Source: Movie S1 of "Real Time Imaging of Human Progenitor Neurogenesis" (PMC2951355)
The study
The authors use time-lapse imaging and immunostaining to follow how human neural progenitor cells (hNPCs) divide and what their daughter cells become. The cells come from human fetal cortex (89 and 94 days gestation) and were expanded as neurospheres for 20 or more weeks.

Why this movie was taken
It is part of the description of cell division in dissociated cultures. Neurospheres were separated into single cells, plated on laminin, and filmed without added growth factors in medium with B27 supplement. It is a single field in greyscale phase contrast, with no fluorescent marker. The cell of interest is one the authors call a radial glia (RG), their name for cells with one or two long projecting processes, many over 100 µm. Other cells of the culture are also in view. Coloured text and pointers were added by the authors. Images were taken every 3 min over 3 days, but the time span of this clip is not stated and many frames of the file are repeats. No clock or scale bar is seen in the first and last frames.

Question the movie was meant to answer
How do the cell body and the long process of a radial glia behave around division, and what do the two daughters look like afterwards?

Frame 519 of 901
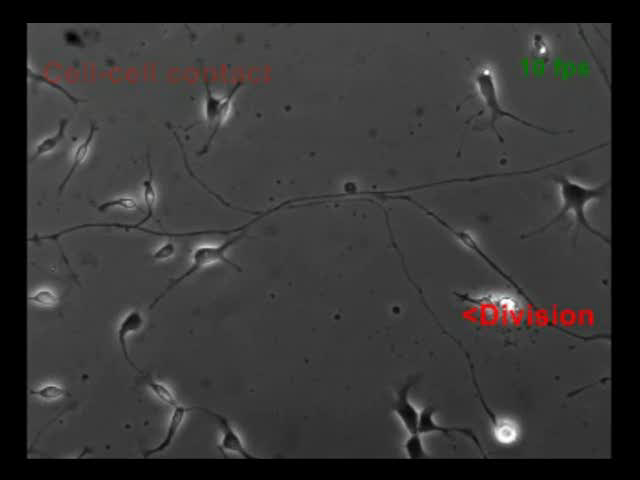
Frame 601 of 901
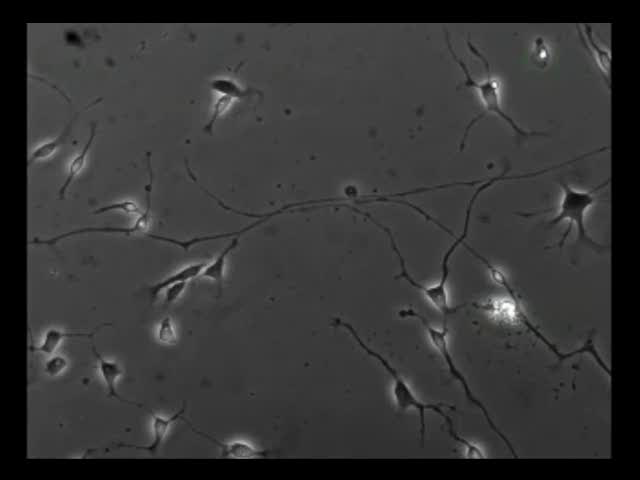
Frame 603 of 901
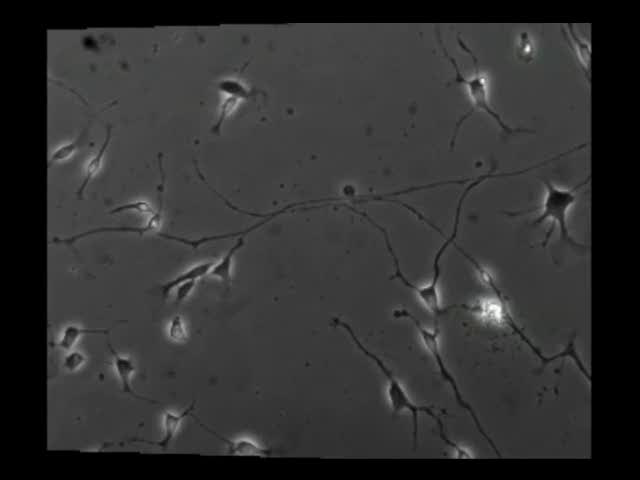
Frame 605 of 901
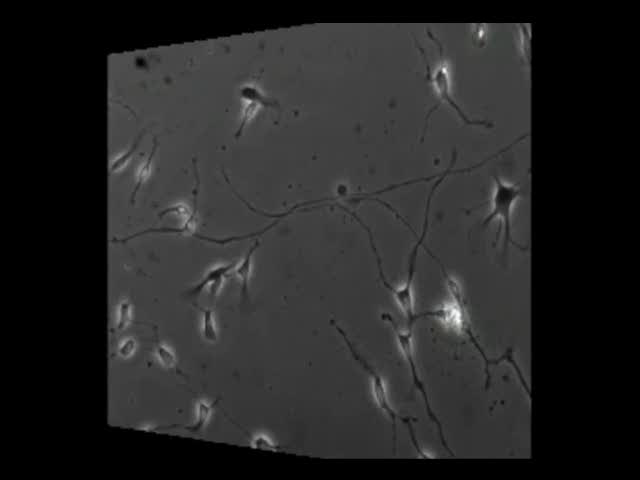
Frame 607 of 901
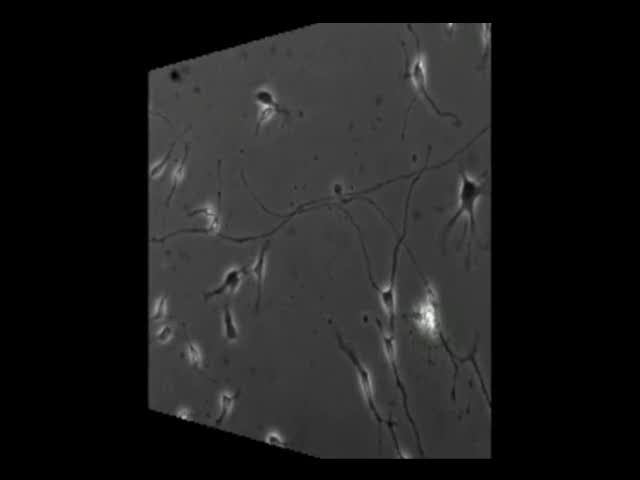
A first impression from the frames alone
One rounded progenitor breaks into three bodies that all spread and survive to the end of the view. Seen: one bright sphere (489; 741-746) becomes three lobes (772), then three dark bodies (515-519; 789-798) that spread, separate and grow processes (541-601). Established: tripolar mitosis usually reflects extra or fragmented spindle poles and often gives aneuploid cells; an active spindle checkpoint can lengthen rounding. Inference: these cells had 20 or more weeks of expansion, so a centrosome or ploidy defect is plausible. It is unusual that all three bodies re-spread, and one seems to become long and process-bearing.

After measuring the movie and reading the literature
One brain progenitor splits into three at once
In a culture of long-expanded human fetal brain progenitors, one of eight well-seen dividing cells split directly into three bodies that stayed joined at one point for a while and began to spread, although only one of the three could be followed to the end and no DNA was stained.

Limits first: this is one event, without DNA or centrosome label, and only one of the three bodies is followed to the last image. Nuclei, ploidy, cause and later survival are untested.

A progenitor that is not the subject of the movie divides into three; it is 1 of 8 divisions measured here, and the other 7 are two-way. The cell is a large multipolar cell standing alone below the radial glia shaft. It pulls in its processes, stays a smooth sphere for 11 distinct images, and then turns triangular with Y-shaped grooves. Three images later it is three dark, separate bodies. The slow part of the file is a replay, so this is one event seen twice. No other cell is near the sphere and no two-cell stage comes first, so successive divisions or an intruding cell are very unlikely.

As the bodies move apart, three arms meet at a single dark node for about 20 images. A shared midbody would look like this, but that identity is inferred.

Six two-way divisions in the same field spend about 5-7 images as a smooth sphere. The automatic count, which includes the lobed stage, narrows the gap: 14 images against 5-10. Multipolar mitoses are known to be delayed (PMC2289843); with one event this is consistent, not proof. The sphere is the largest of eight, 26.8 px, but the next is 26.0, and a doubled cell should be near 31 px. This goes against simple genome doubling without excluding it. The three areas look unequal, 211, 139 and 108 px, which leaves some room for an anucleate fragment.

The first reader's observation stands with one correction: survival of all three to the end is not shown, because the right and lowest bodies reach or leave the lower edge. A tripolar division is the best reading; the centrosome or ploidy defect and the link to long expansion remain guesses.

The paper sorts 54 divisions as symmetric or asymmetric and does not mention this event or ploidy. Fig. 2E-H probably shows one daughter in a corner without comment.

Tripolar division is well known in other cells, with daughters that can live for a time (PMC3382600) although most are said to die (PMC3208627). Fetal progenitor lines are known to gain trisomies (PMC2765070). This is a new case of a known kind. The deciding test is a DNA and centrosome label, with counts of three-way divisions by passage.

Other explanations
1. Two-way division plus a large anucleate fragment: about 7%. For: areas 211/139/108 px and no DNA label. Against: each body spreads while in view, and the smaller right one grows a process and migrates.
2. Two fast successive divisions: about 2%. Against: three lobes in one image, no two-cell stage, no second rounding.
3. A second cell joining: about 1%. Against: the sphere is alone for 11 images and all three arms meet at one node.
4. Artefact (repeats, splice, overlay): under 1%. Repeats were removed, and the replay maps image by image onto the first pass; captions do not cover the cell at the split.
5. Partner question, later re-fusion of two daughters: not excluded, since two reach or leave the edge; none is seen.
6. Partner question, chance long rounding: sampling is shared with the neighbours and cannot explain it, but a single cell being the longest of seven timed has a 1 in 7 chance by rank alone.

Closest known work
Nearest, all opened by passages:
PMC2289843: multipolar divisions in cancer lines and HEK293, 1-7% of mitoses, prolonged metaphase, near-random segregation. Same kind of division and same delay; differs in cell type and has chromosome data.
PMC3382600: confined HeLa cells give 3-5 daughters, mostly viable just after division, with delay; under 1% unconfined. Similar appearance; a cancer line.
PMC3208627: tripolar divisions of drug-made tetraploid cells, more frequent when p53 is abnormal; most progeny said to die later.
PMC2765070: same kind of human fetal progenitor culture, 21 lines; trisomy 7 in 24% and trisomy 19 in 5% of lines after 9-25 weeks. Mitotic errors discussed; no hit for centrosome, multipolar or tripolar.
Seen as search abstracts only: PMC4930206, PMC5180086 and PMC5303270 (abnormal mitoses or excess centrosomes in neural progenitors after radiation or Zika virus); PMC13325660 (viable spontaneous multipolar mitosis in cancer cells).
What is left as new: only the cell type and the early behaviour of the daughters, in one cell.

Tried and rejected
- Repeated frames or a splice as cause: rejected.
- A grossly doubled (tetraploid) mother: the diameter goes against it but does not exclude it.
- Equal or unequal partition: 211/139/108 px in one image, merged with the frame edge in the next; a two-way control gave 120/107 and 217/209 px, but another gave 324/249, so inequality is only suggestive.
- Automatic search for three-way divisions in S2: found captions and debris, dropped.
- Hours from the S2 clock: its radial glia takes about 5 kept frames (roughly 30 min) from rounding to cleavage. Culture and cell type differ, so it was not used to date S1.

